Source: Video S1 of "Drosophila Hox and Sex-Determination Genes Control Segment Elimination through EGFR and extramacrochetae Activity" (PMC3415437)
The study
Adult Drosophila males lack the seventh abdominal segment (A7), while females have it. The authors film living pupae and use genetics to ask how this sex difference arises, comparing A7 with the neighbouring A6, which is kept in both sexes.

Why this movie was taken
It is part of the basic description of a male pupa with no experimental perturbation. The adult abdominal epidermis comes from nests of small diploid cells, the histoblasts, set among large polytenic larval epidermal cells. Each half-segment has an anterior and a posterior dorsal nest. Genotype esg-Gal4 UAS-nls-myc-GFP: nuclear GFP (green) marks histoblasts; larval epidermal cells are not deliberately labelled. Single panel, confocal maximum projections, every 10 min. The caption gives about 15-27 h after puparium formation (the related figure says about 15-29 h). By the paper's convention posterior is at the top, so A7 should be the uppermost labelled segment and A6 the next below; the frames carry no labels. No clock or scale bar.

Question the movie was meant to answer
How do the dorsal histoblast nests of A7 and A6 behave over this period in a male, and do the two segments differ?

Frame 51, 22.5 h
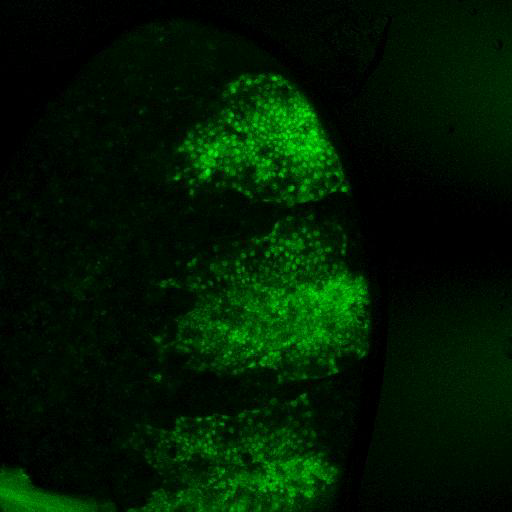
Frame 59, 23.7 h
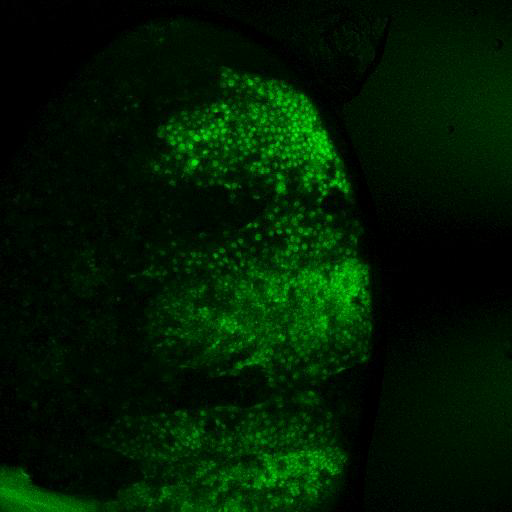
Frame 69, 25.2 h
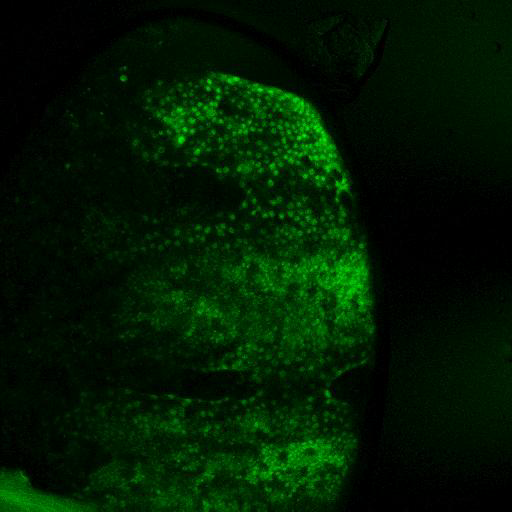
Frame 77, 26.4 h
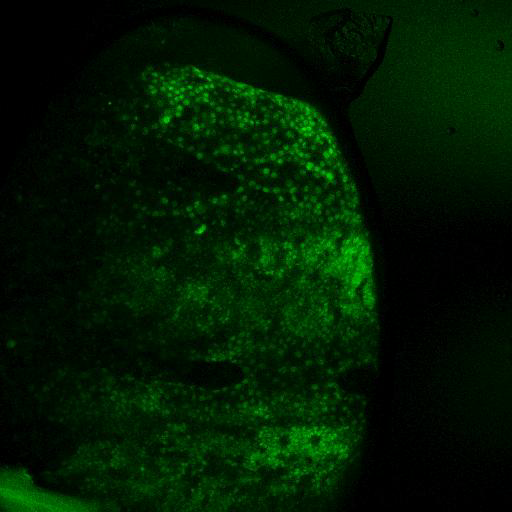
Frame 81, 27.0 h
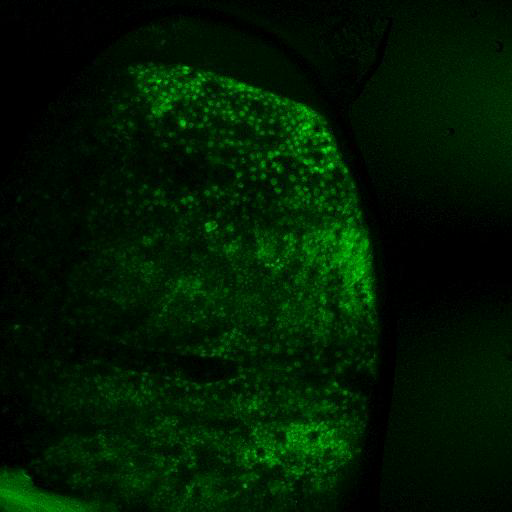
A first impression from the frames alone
A7 seems to shorten along the body axis while A6 lengthens and pushes the border rearward. Seen: from about 24.1 to 25.2 h the A7-A6 bay shifts rearward with little change in width, so A7's front gives way about as fast as A6's rear advances. By 26.4 h the bay has shifted about twice as far as the A6-A5 cleft, while A7's rear edge barely moves. By eye A7 loses roughly a sixth of its projected length and A6 gains slightly. The notes describe A7 as still spreading. Inference: A7 may already be yielding ground to A6, by compression, cell loss or passive pushing, before any visible elimination. The main alternative is that A7 rolls over the curved abdominal tip.

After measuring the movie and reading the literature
A7 shortens in projection as A6 lengthens
In one filmed male fly pupa the doomed last abdominal segment appears to lose about a fifth of its length while its neighbour stretches, but the loss begins at a fixed rear rim where the tissue may simply turn over the body's tip, and neighbouring tissue is also sliding rearward.

What cannot be tested comes first: surface curvature cannot be corrected from projections, and no live female or extrusion-blocked movie covers this time. The cause is therefore open, and everything measured comes from one male.

The reader's description holds, with corrections. Over the last 20 steps the dark bay between A7 and A6 moves rearward, at first with constant width (45 px at frames 61 and 69, x185-205), and 1.6-1.7 times as far as the A6-A5 cleft. The pupal outline is still, and known sub-pixel shifts are recovered to 0.02 px. Following tissue, A7 shortens in 7 of 7 columns by 12-29% and A6 lengthens in 7 of 7 by 10-23%. A7's rear edge is fixed only away from the midline; nearer the midline it advances as far as the front.

Is A7 yielding to A6? Tissue in view, including A5, flows rearward, as larval epidermal cells are known to do in A2 until about 28 h. A push from A6 is not needed. In frames 61-71 only A7's rear zone shortens consistently (-23%, 7 of 7 columns), while 34-94 px inward the mean is -2%. The rim also brightens. Tissue turning over the tip would look like this, and sections at about 38-40 h show A7 on a bend; the bend at 25-28 h is inferred.

Other results point the other way. In frames 71-81 inner A7 also shortens (-12%, 7 of 7; -13%, 5 of 6), more than visible A5 (-3%, 4 of 7), and texture 35 px inward does not narrow. My earlier argument that A5 compresses equally did not survive this test. Detected A7 nuclei fall 21% even with a brightness-independent threshold while A6 rises, although tilt can still hide nuclei. Narrowed rim texture (6 of 8 columns) cannot separate tilt from crowding.

In Video S2 the A7 unit shortens 11-14% in three of four strips, so the pattern repeats partly in 1 of 3 other movies opened. The paper states backward movement of A6 from 36 h, though its Fig. 2A shows the approach earlier, and brackets A7 narrowing only at 42-50 h.

Verdict: a real projected movement. General flow against a curved or folded terminus is favoured (about 55%), with true early A7 shortening a live rival (about 30%; as the specific late inner-A7 claim, 25%). Z-stacks from a few males and females at 24-29 h would decide.

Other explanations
(1) Genuine early in-plane shortening of A7 while A6 gains ground (about 30%). For: inner A7 strain in frames 71-81, larger than A5; fewer detected A7 nuclei; partial repeat in S2. Against: none in the inner zone in frames 61-71, when the border already moves; loss begins at the rim; A6/A5 border also compresses (-0.21), though that is a border, not a segment body; one animal; no curvature correction.
(2) Active pushing by A6 (about 7%). For: A6 body stretches 7/7. Against: medially the bay keeps its width for 8 frames while both edges move, and A5 moves too. Strain inside the bay is not informative because its cells are unlabelled.
(3) Early histoblast death or extrusion (about 5%). Untested here; the paper documents it from about 36-38 h.
(4) Drift or matching error (<3%): outline fixed, sub-pixel controls recovered.

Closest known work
Nearest: PMC3415437 (source, opened in passages and figures). Same: A7 narrows and A6 moves rearward. Differs: stated for 36-50 h and attributed to elimination.
PMC3314956 (opened in passages): larval epidermal cells migrate posteriorly to about 28 h, most near the dorsal midline, with compaction at segment boundaries. Same direction and time; differs in segment (A2) and cell type.
PMC8967408 (opened in passages): spreading and tension of dorsal histoblast nests; no A7/A6 comparison in the passages read.
PMC4207640 (opened in passages): Abd-A/Abd-B expression in A6 and A7, no movement.
The source's ref. 15 on male A7 was not found by search or opened.
Left as new: only the measured projected A7 shortening and A6 lengthening at about 25-28 h, in one male.

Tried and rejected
Fixed-column outline lengths: cells move medially. A check strain zones at fixed y: the rim zone included off-tissue points in some columns, so its -0.33 is replaced by rim-relative values. My first argument that A5 compresses as much as inner A7 (-0.14) is withdrawn: a per-interval fit gives A5 -0.06 and -0.03. Strain inside the unlabelled bay is dropped. A first tracking script gave no output. Registration on the genital-side structure was off at frame 1 and otherwise within about 2.4 px. In S2 the A6p-A7p gap varied between strips, so only rear-to-rear distances are used.

